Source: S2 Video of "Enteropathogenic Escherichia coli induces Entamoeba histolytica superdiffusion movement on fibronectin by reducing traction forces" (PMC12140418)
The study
The authors film trophozoites of the parasite Entamoeba histolytica (strain HM-1:IMSS) on arrays of elastic PDMS micropillars, with or without prior contact with Escherichia coli, and measure their movement and the forces they put on the pillars.

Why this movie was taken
By caption and file order, it is the example of trophozoites incubated with enteropathogenic E. coli O55 (30 min at 37°C, then washed to remove most bacteria) on fibronectin-coated pillars. Unsure: the caption says curved shapes, out-of-focus shadows of E. coli at different heights, fill the screen, but these are not evident in the first and last frames, so the file may instead be the companion movie without bacteria (S1 Video). Bright field, 20x objective, 37°C, no fluorescent marker, single panel. The regular dot lattice is the pillars (2 µm wide, 4 µm centre to centre); trophozoites average about 25 µm across. One image every 4 s; clock in min:s, 00:00 to 13:16. No scale bar; the stated imaging field is about 266 µm wide.

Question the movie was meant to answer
How do the trophozoites move over the pillar array in this condition?

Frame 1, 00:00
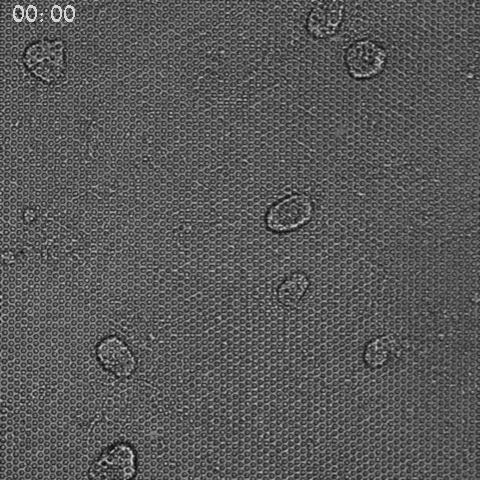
Eight *Entamoeba histolytica* trophozoites, two of them cut by the field edge, sit separately on a bed of flexible pillars, each amoeba spanning several posts, with bacteria all around them. In other work, these cells move by contracting an actin and myosin II cortex, which pressurizes the cytoplasm and drives blebs or broader protrusions forward while the rear is pulled in. On fibronectin they also attach through a surface receptor and build actin-rich dots and adhesion plates (PMC4346268, PMC5986921). Pulling through such contacts bends the pillars, which therefore act as force sensors. The experiment asks how the amoebae crawl after meeting enteropathogenic *E. coli*. In co-culture, trophozoites engulf enteropathogenic *E. coli* and then show more surface Gal/GalNAc lectin and do more damage to epithelial cells (PMC2447883), so contact could also alter adhesion and crawling.

At the start most cells are compact and ovoid, without long pseudopods; the central one is about 25 by 17 µm. The upper-left cell is more angular, and the lower-right one has a ragged, poorly defined side, possibly a thin protrusion or a trailing region. Their granular interiors probably reflect the vacuole-rich cytoplasm, though pillars showing through add texture. Faint curved rods a few micrometres long, easily lost against the pillar pattern, fill the space between the amoebae and are absent from the companion film without bacteria. They are therefore the *E. coli*, still numerous despite the wash. Elongation hints at polarity, but one frame cannot show direction, speed or whether any cell is moving, and no pillar bending is obvious at this magnification.

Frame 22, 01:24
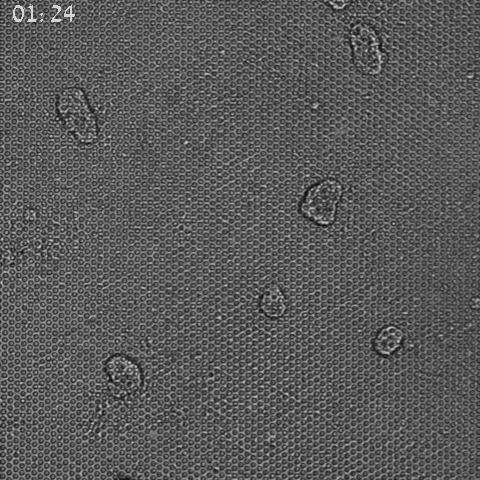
The trophozoites are actively crawling, each on its own course: the upper-left cell moves toward the field centre, the central one rightward, the small cell below it down and left, while the top-edge and bottom-edge cells leave almost entirely. Such divergent paths rule out simple fluid drift. The upper-left amoeba is fastest, advancing about 36 µm in 84 s (roughly 26 µm/min), mostly in the second half. It passes through a lobed shape before lengthening along its path, probably as competing cytoplasm-filled protrusions give way to one front while myosin II draws in the rear.

The central cell, elongated at first, broadens and becomes angular with little rear tail, perhaps redirecting its front. The upper-right cell also elongates but shifts only about 8 µm, so shape change alone does not ensure travel. The lower-right cell moved toward its earlier ragged side and rounded up, which favours a leading protrusion there over a trailing region. The bacterial rods around the cells rearrange almost completely from one image to the next, so most are freely moving, though a cluster lies against the lower side of the lower-left cell by 01:16. Pillar bending remains unresolved.

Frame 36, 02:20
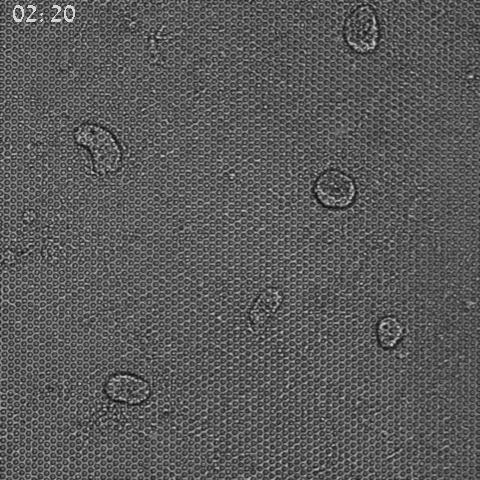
The trophozoites keep crawling by switching between compact and extended shapes, each on its own schedule. The upper-left amoeba is still fastest, about 20 µm in 56 s. It first shortens, then pushes a lobe sideways and pours into it, ending as a curved body with its rear trailing. A new protrusion replacing the old front, with myosin II contraction probably supplying the pressure, would turn a cell this way.

The central cell creeps about 10 µm up and right, lengthening and then rounding; the lower-left one swings its long axis by roughly a quarter turn with little travel. The small cell below centre stays compact until about 02:00, then stretches down and left to about 27 µm; its faint edge suggests it has thinned. The lower-right cell barely advances.

A speck drifts steadily down-left past these cells, so flow is not what moves them. Bacterial rods stay clustered along the lower side of the lower-left cell throughout, many lying end-on to it. They may be adhering or merely gathering there, and none is visibly taken in. A larger tangle, probably a chain or clump of bacteria above the focal plane, tumbles near the top late on.

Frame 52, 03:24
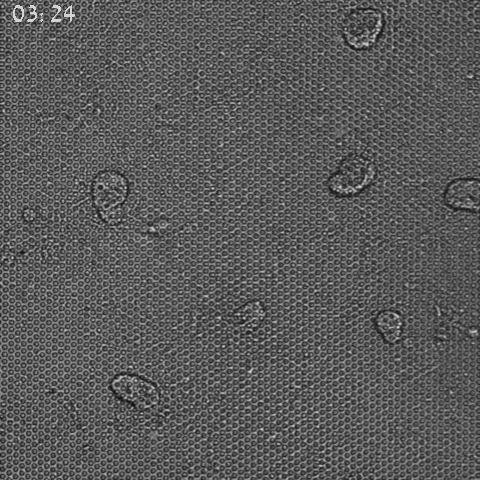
The amoebae crawl by repeatedly rebuilding their front, and how steadily each one does so sets how far it goes. The upper-left trophozoite straightens out of its curve and travels down the array at a fairly even pace, about 25 µm in 64 s. Its leading end grows ragged and thin before a small lobe forms there behind which the body rounds up, probably as myosin II contraction at the rear pushes cytoplasm forward.

The central cell sends a narrow lobe up and right around 02:52, fills it within about 12 s, then starts a new ragged protrusion on its upper side, moving about 13 µm. The small cell pulls in its rear, shortens and turns leftward behind a faint front. The lower-right and top cells barely travel, while a new trophozoite crawls in from the right.

Among the many single rods, larger bacterial clumps drift and change shape near the upper-left and lower-right cells. One abuts the leading end of the upper-left cell from about 03:08 to 03:16 and has moved clear by 03:20, so this contact ends without capture.

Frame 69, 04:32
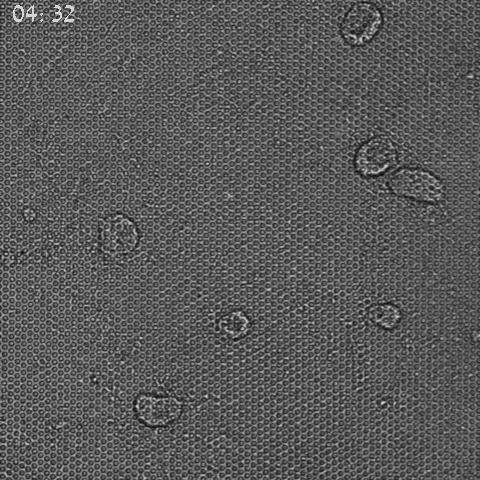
The amoebae keep crawling by renewing their fronts, and two now come side by side. The trophozoite that entered from the right is now the fastest, its front advancing about 30 µm in 68 s. It travels left as a smooth oval until about 04:08, tapers at its leading end by 04:20, then lengthens into that taper and abuts the central cell. Myosin II contraction at its rear probably drives cytoplasm forward. The central cell extends a pointed front up and right, ruffles along its upper side, then rounds up at the meeting. Whether the two adhere or simply touch is unclear.

The upper-left cell slows slightly (about 21 µm), broadening as it goes. The lower-left cell now travels about 16 µm, swinging its long axis twice, while the small cell stretches and rounds again. The lower-right cell hardly moves. A long bacterial chain reaches its right flank by 03:36, stays close until about 04:00, and is on its opposite side, still extended, by 04:12 to 04:20. The chain evidently slides over or under the cell, so prolonged closeness does not lead to visible uptake.

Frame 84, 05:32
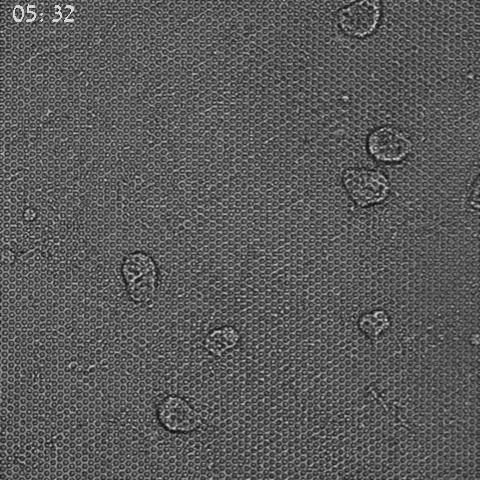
The contact between the two neighbouring amoebae is transient: they slide past each other and largely part, so any adhesion was too weak to hold them. The newcomer slips beneath the central cell on the field, their facing sides flattening by 04:52. It then spreads a thin, ragged front down and left around 05:04, fills it by 05:20 and ends angular, having travelled about 27 µm in 60 s. Rear contraction probably drives this filling. The central cell stays rounded and moves about 10 µm up and right; it was already heading that way, so a push from its neighbour is possible but not needed.

The upper-left trophozoite travels nearly as far (about 26 µm), sending out a lobe, filling it, rounding, then extending a new ragged front. The lower-left and small cells move 11–12 µm, the lower-right about 7 µm; another trophozoite appears at the right edge. A probable bacterial chain below the lower-right cell goes from compact to stretched out, without visible capture.

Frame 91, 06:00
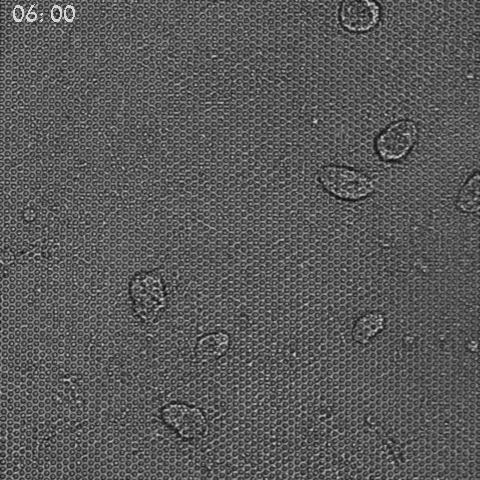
The two neighbouring amoebae now separate fully, each lengthening along its own path, so their contact neither trapped nor paired them. The newcomer abandons its down-left front and draws out leftward into a smooth, tapered body about 32 µm long, moving roughly 11 µm in 28 s. The central cell swings its long axis up and right but advances only about 5 µm.

The upper-left trophozoite covers about 11 µm and shows a short front cycle: a thin, ragged leading end from 05:36 to 05:40 is filled by 05:44, the body broadens by 05:56, and the front is ragged again at 06:00. Pulses of rear contraction probably refill each new protrusion. The small cell creeps about 6 µm behind a faint front; the lower-left cell elongates down and right with little travel.

A probable bacterial clump left of these cells moves back and forth while a speck elsewhere drifts steadily, suggesting bacterial swimming, although local currents remain possible. No uptake is visible.

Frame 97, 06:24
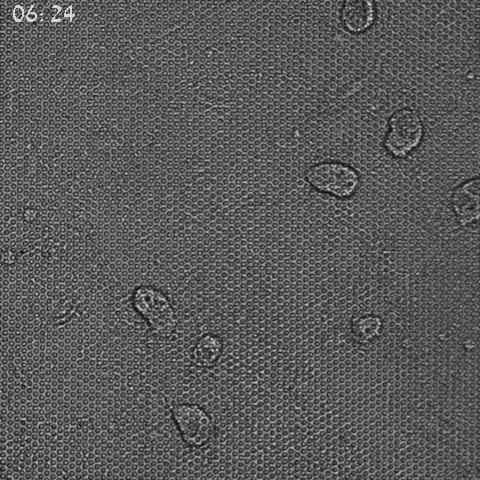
Several trophozoites are steering now, by shifting where their front forms, rather than speeding up. The upper-left amoeba, which had been heading straight down the array, swings its long axis down and right as a thin, faint-edged protrusion extends at that corner, clearest around 06:16. Its body follows by about 8 µm in 24 s while the opposite end stays smooth and sharply outlined, consistent with myosin II contraction there pushing cytoplasm forward. This brings it closer to the small cell, which rounds up and barely travels; one approach is not evidence of attraction.

The lower-left cell spreads a ragged front at 06:04, fills it by about 06:12, then turns downward and becomes pear-shaped with a narrow rear, probably a contracting uroid or a lingering attachment. The central cell bulges upward, leaving a notch in its side by 06:20, while the newcomer shortens and continues about 8 µm leftward.

Probable bacterial chains bend and re-form beside the upper-left cell, without visible contact.

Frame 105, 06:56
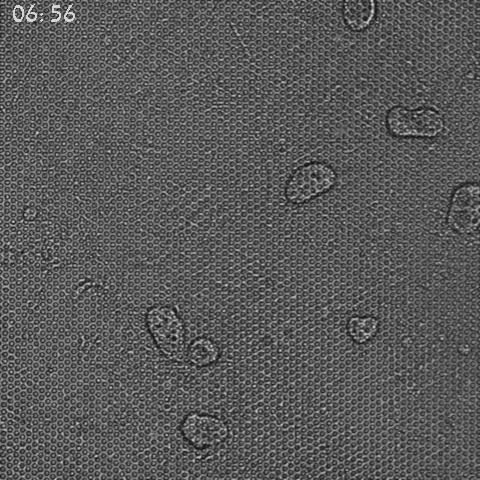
The central trophozoite turns by building a new front on its flank. A lobe emerges from its upper right side by 06:36, extends by 06:40, and the body empties into it until the cell lies at right angles to its former axis, about 31 µm long. The former lower end is drawn in as the lobe fills, probably by actomyosin contraction driving cytoplasm into a locally weakened cortex. Its centre moves only about 9 µm, so much of this activity goes into steering.

The newcomer travels about 12 µm, first behind a ragged leftward front, then swinging down and left by 06:52. The lower-left cell withdraws its narrow rear by 06:36 and broadens rightward, so any attachment there released.

The upper-left cell advances about 14 µm and abuts the nearly stationary small cell by 06:52. Both outlines persist, so this is contact without visible engulfment or fusion. Probable bacterial chains stretch and bend nearby, again without visible uptake.

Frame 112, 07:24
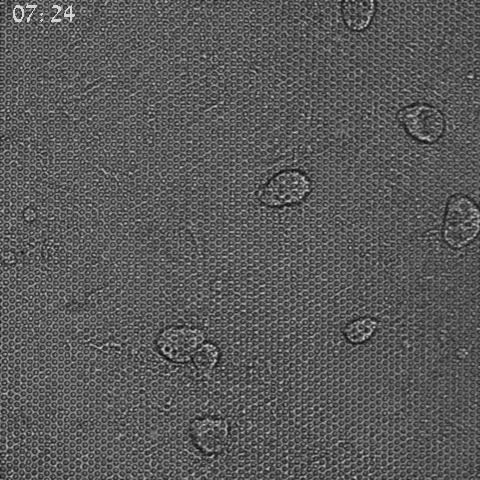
The upper-left trophozoite turns at its contact with the small cell, making a new front alongside its neighbour instead of pushing through it. From about 07:12 a faint-edged lobe bulges over the small cell's upper side. The body fills it by 07:24, swinging the long axis from downward to nearly horizontal as the cell's centre moves about 11 µm. The small cell shifts only 2–3 µm and its outline persists, so there is still no engulfment or fusion. The neighbour may simply block the old front, leaving cytoplasmic pressure to open a weaker patch of cortex beside it, but contact-triggered signalling is also possible.

The central cell draws in its left end, tapering by 07:12 and rounding by 07:24, probably through rear actomyosin contraction, yet gains only about 5 µm. The newcomer travels farthest, about 14 µm leftward, behind a thin, ragged front. The right-edge cell moves about 7 µm inward and downward, while the lower-right cell elongates with little travel. A probable bacterial chain left of the touching pair clumps and stretches out, uncaptured.

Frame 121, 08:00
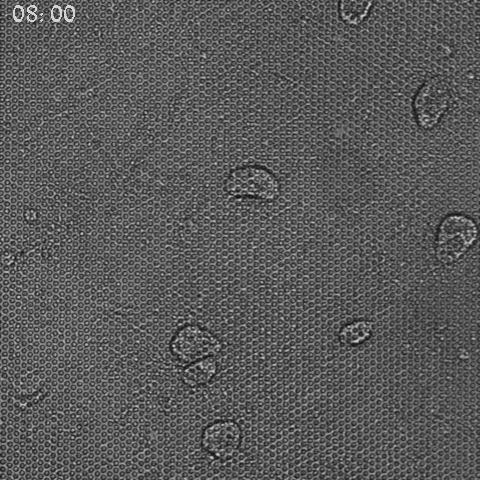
The touching pair stay in contact but keep rearranging, so the upper-left cell's turn at 07:24 was provisional. It gives up the lobe over its neighbour, tapers upward from 07:36 to 07:48, then broadens rightward by 08:00. The small cell slides about 9 µm beneath it, and their facing sides flatten into a sharp, nearly straight boundary. Both remain distinct: mutual pressing would explain this shape, while weak adhesion is possible.

The right-edge cell shows rear release. Travelling downward about 10 µm, it trails a narrow process from its upper end at 07:44 that is gone by 07:52, probably a last attachment to the pillars detaching under actomyosin tension.

The central cell pours into an upper lobe by 07:36, elongates, then narrows behind a ragged upper-right front, gaining about 12 µm. The newcomer is fastest, about 19 µm leftward. The probable bacterial chain moves away from the pair, uncaptured.

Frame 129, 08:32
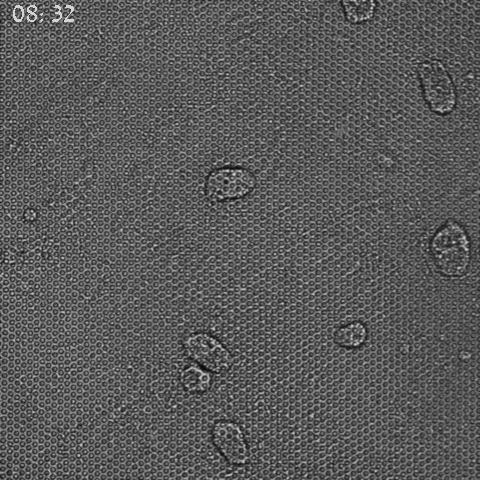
The upper-left trophozoite now gets past its neighbour by flowing around it. By 08:12 a lobe curves over the small cell's right flank. Cytoplasm fills it, and by 08:28 the rear has drawn in and the cell has straightened into an oval pointing down and right, its centre displaced about 9 µm. The small cell rounds up and shifts only about 4–5 µm, so their broad shared boundary shrinks to a narrower contact, arguing against strong adhesion. A bright round feature at the small cell's edge late on may be a vacuole or a bleb. Neither cell engulfs the other.

The newcomer remains fastest, about 13 µm leftward: it spreads a ragged front at 08:04, lengthens into it by 08:12, then shortens, probably as actomyosin retracts the rear. The central cell, now far up and right, elongates behind a ragged upper end with a smooth rear, gaining about 10 µm. The lower-left cell elongates down and right, moving less. Probable bacteria show no visible uptake.

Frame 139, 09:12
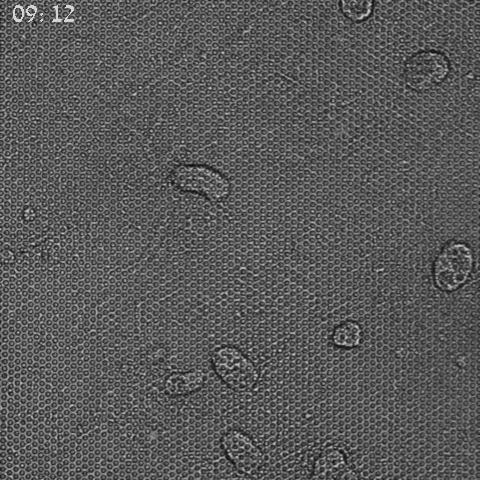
The touching pair now part, as each amoeba builds a front facing away from the other. The upper-left trophozoite rounds up by 08:44, then tapers down and right, its centre moving about 17 µm in 40 s. The small cell flattens and stretches leftward behind a faint, ragged edge from 08:52, gaining about 7 µm. Only a narrow gap separates them by 09:12, with no long tether, which again argues against strong adhesion. Opposing fronts may reflect contact-triggered repolarization, but independent steering would look the same.

The newcomer abandons one front for another: a lobe bulges down and left at 08:40, withdraws by 08:52, and cytoplasm fills a new leftward protrusion, leaving a curved body about 33 µm long. The central cell turns leftward; a pointed rear process at 09:00 is gone by 09:04, probably a last attachment released by actomyosin tension. The right-edge cell moves about 10 µm downward, the lower-right cell stays compact, and another trophozoite enters at the bottom. No bacterial uptake is visible.

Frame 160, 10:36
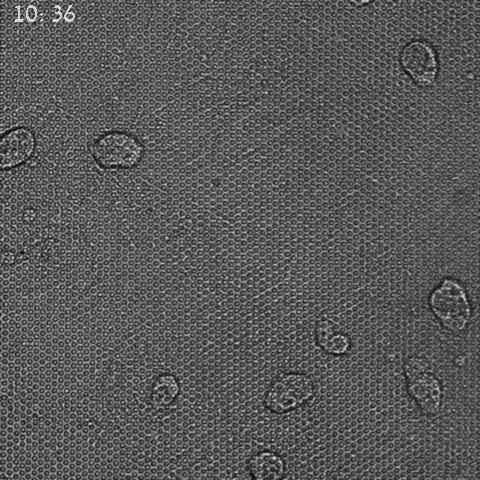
The trophozoites travel fastest when one front stays dominant, and the amoeba that entered at the bottom edge now outpaces the rest. It covers about 66 µm in 84 s (roughly 47 µm/min), first rightward, then curving upward from 10:08. It spreads a faint, ragged protrusion, lengthens into it, and ends with a thin leading lobe ahead of its thicker body, probably as rear actomyosin contraction pushes cytoplasm forward. The newcomer moves about 49 µm up and left, narrowing and refilling its front without losing direction. Another trophozoite enters ahead of it, but they do not touch.

The formerly touching pair part completely: the upper-left amoeba moves about 32 µm away while the small cell rounds up after about 11 µm, further evidence against lasting adhesion. The lower-right cell stays compact until 10:24, then has a thin lobe beside its round body by 10:36. A bleb from local cortical weakening is likely, so its earlier stillness was not loss of motile capacity. No bacterial uptake is visible.

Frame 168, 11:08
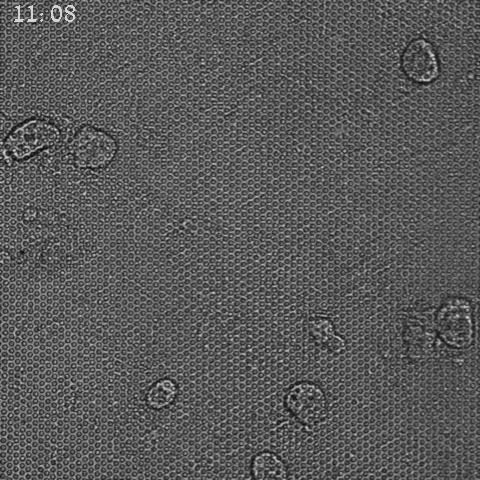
The bottom-edge trophozoite runs into the right-edge cell, and its fast run becomes spreading beside a neighbour. It refills its thin leading lobe by about 10:48, thins again, touches the other cell's lower left flank around 10:56, then passes up along that flank. Its centre travels about 27 µm in 32 s. By 11:08 its outline is so faint that the pillars show through, probably because it has flattened, though a focus change could contribute. The right-edge cell keeps its sharp outline and shifts about 10 µm downward, so there is no engulfment or fusion.

The lower-right cell now empties its round body into the lobe: the body narrows as the lobe becomes granular and better defined. The lobe therefore serves as a working front, not just a transient bleb, with actomyosin contraction probably driving the transfer.

The newcomer slows to about 12 µm, spreading into a broad, faint-edged shape as the left-edge amoeba crawls inward. Their gap closes from about 32 to 7 µm, without clear contact. No bacterial uptake is visible.

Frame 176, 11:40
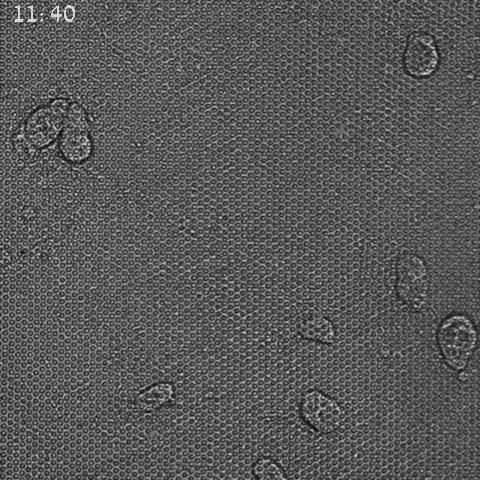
The newcomer and the left-edge trophozoite now meet, and both redirect their fronts along each other instead of stopping. The newcomer tapers toward its neighbour by 11:12 and touches it around 11:20. Their facing sides flatten by 11:28, then it pushes a lobe up the neighbour's flank and fills it, ending about 32 µm long and lying alongside. The left-edge cell turns upward, its rear ragged, possibly a contracting uroid. Both outlines persist, so there is no engulfment or fusion. Blocked fronts probably divert pressurized cytoplasm to free cortex nearby, though contact signalling could also act.

The bottom-edge trophozoite leaves the right-edge cell by 11:36, having travelled about 30 µm upward in 32 s, so contact barely slowed it. Its outline fades and recovers while its neighbours stay sharp, which favours repeated flattening over a focus change. The right-edge cell moves about 10 µm downward, tapering below.

The lower-right cell has absorbed its old round body into a single wedge, completing the transfer, yet gains only about 5 µm. No bacterial uptake is visible.

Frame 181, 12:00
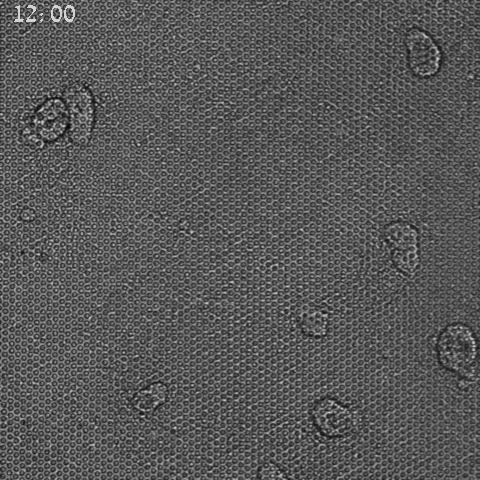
The bottom-edge trophozoite stays the fastest by steering without pausing, covering about 19 µm in 20 s (roughly 57 µm/min). It narrows and lengthens upward by 11:48, then bulges a lobe to its upper left by 11:56. Cytoplasm fills this lobe as the lower end tapers and draws in by 12:00, leaving a broad front and pointed rear. Actomyosin contraction at the rear probably supplies the pressure.

The newcomer slides about 10 µm up its neighbour's flank, so their contact slows but does not stop it. Its outline fades, probably from flattening, while the left-edge cell beside it becomes compact and sharply outlined, gaining about 5 µm. Small knobs persist at that cell's lower left, opposite its movement, strengthening the case for a uroid. Both cells remain distinct.

The lower-right cell contracts its wedge into a smaller, compact body, shifting only about 4 µm, so completing a front did not start a sustained run. The right-edge cell broadens and slows to about 4 µm. Bacterial rods remain dense around all the cells, including the small one at lower left, but none is visibly captured.

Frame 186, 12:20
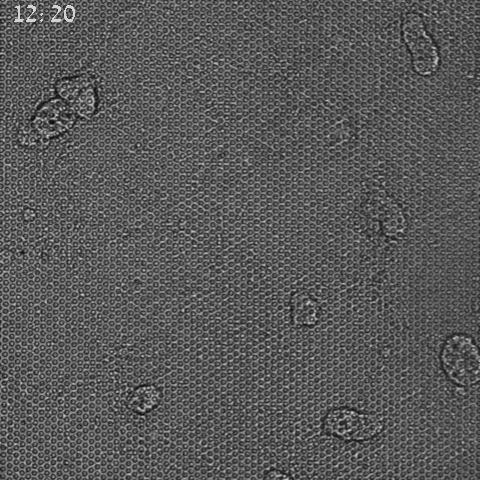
The bottom-edge trophozoite keeps its fast run by pouring through the front it opened on its upper left. By 12:04 a sharply outlined, rounded lobe leads a fainter body. The lobe is absorbed, then a thin, ragged front spreads upward from 12:16 while the granular bulk stays behind it. The cell gains about 20 µm in 20 s, probably driven by actomyosin contraction at the rear.

The topmost trophozoite shows that reaching is distinct from travelling: it lengthens upward from about 28 to 35 µm and narrows at its waist while its lower end barely moves, perhaps because rear contacts have not yet released.

The newcomer slides about 11 µm up around its neighbour, regaining a sharp outline before becoming angular. The left-edge cell hardly advances; its knobbed rear persists, and the newcomer now sits against its front, perhaps obstructing it. Both remain distinct.

The lower-right cell resumes modest travel, about 9 µm up and left, and the amoeba below it extends rightward about 13 µm behind a faint lobe. No bacterial uptake is visible.

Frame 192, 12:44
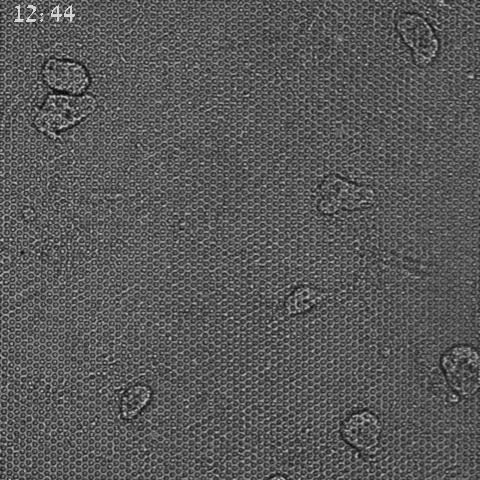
The newcomer and left-edge trophozoite stay in contact but swap places around it, and the obstructed cell now gets a front free. The newcomer rounds up and slides about 13 µm up and left. From 12:28 the left-edge cell spreads a faint-edged lobe rightward beneath it, moving about 6 µm. Its knobbed rear shrinks to a short process by 12:32 and is mostly drawn in by 12:44. This fits a contracting uroid whose actomyosin pushes cytoplasm toward the new opening. Their boundary stays sharp, with no engulfment or fusion.

The bottom-edge trophozoite remains fastest (about 23 µm in 24 s) but turns left: it narrows by 12:24, opens a leftward lobe by 12:32 and fills it by 12:40. The topmost cell draws in its lower end by about 6 µm, supporting delayed rear release. The amoeba near the bottom gathers its extended body into a rounder shape.

Bacterial rods fan out from the trailing side of the fast cell, converging toward it, most clearly from 12:28. They are probably stuck to its rear or gathered in its wake. A larger out-of-focus bacterial strand sweeps in from the right after 12:36 without yet reaching a cell.

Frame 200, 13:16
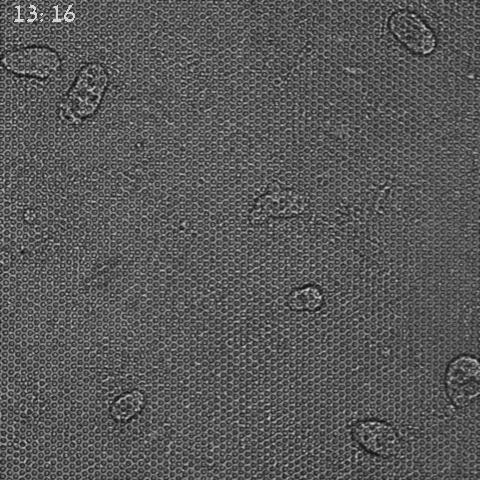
The two touching trophozoites now crawl apart, each behind a front facing away from the other. The newcomer tapers leftward and gains about 21 µm, while the left-edge cell fills its rightward lobe, swings upright and gains about 17 µm. Their long boundary shrinks to a corner by 13:00 and is open by 13:12 with no tether, so this second prolonged contact also looks like mutual obstruction more than firm adhesion. The left-edge cell's knobs are again prominent opposite its movement, so the uroid was not lost, as its near-disappearance had suggested.

The bottom-edge cell remains fastest, about 37 µm in 32 s (roughly 69 µm/min). It bends a lobe down and left by 12:56, empties its trailing part into it by 13:00, then stretches leftward with a faint, probably flattened outline. The topmost cell loses its waist as its rear draws in, again consistent with actomyosin contraction. The lower-right cell rounds up almost in place.

A bacterial strand meets the fast cell's rear at 12:52 to 12:56, then lies farther behind as the cell moves on, so it is touched or briefly dragged but not visibly captured. In the companion film without bacteria, amoebae on the same kind of array mostly stay near their starting points. That fits faster travel after *E. coli* contact, but one film per condition cannot prove the cause.

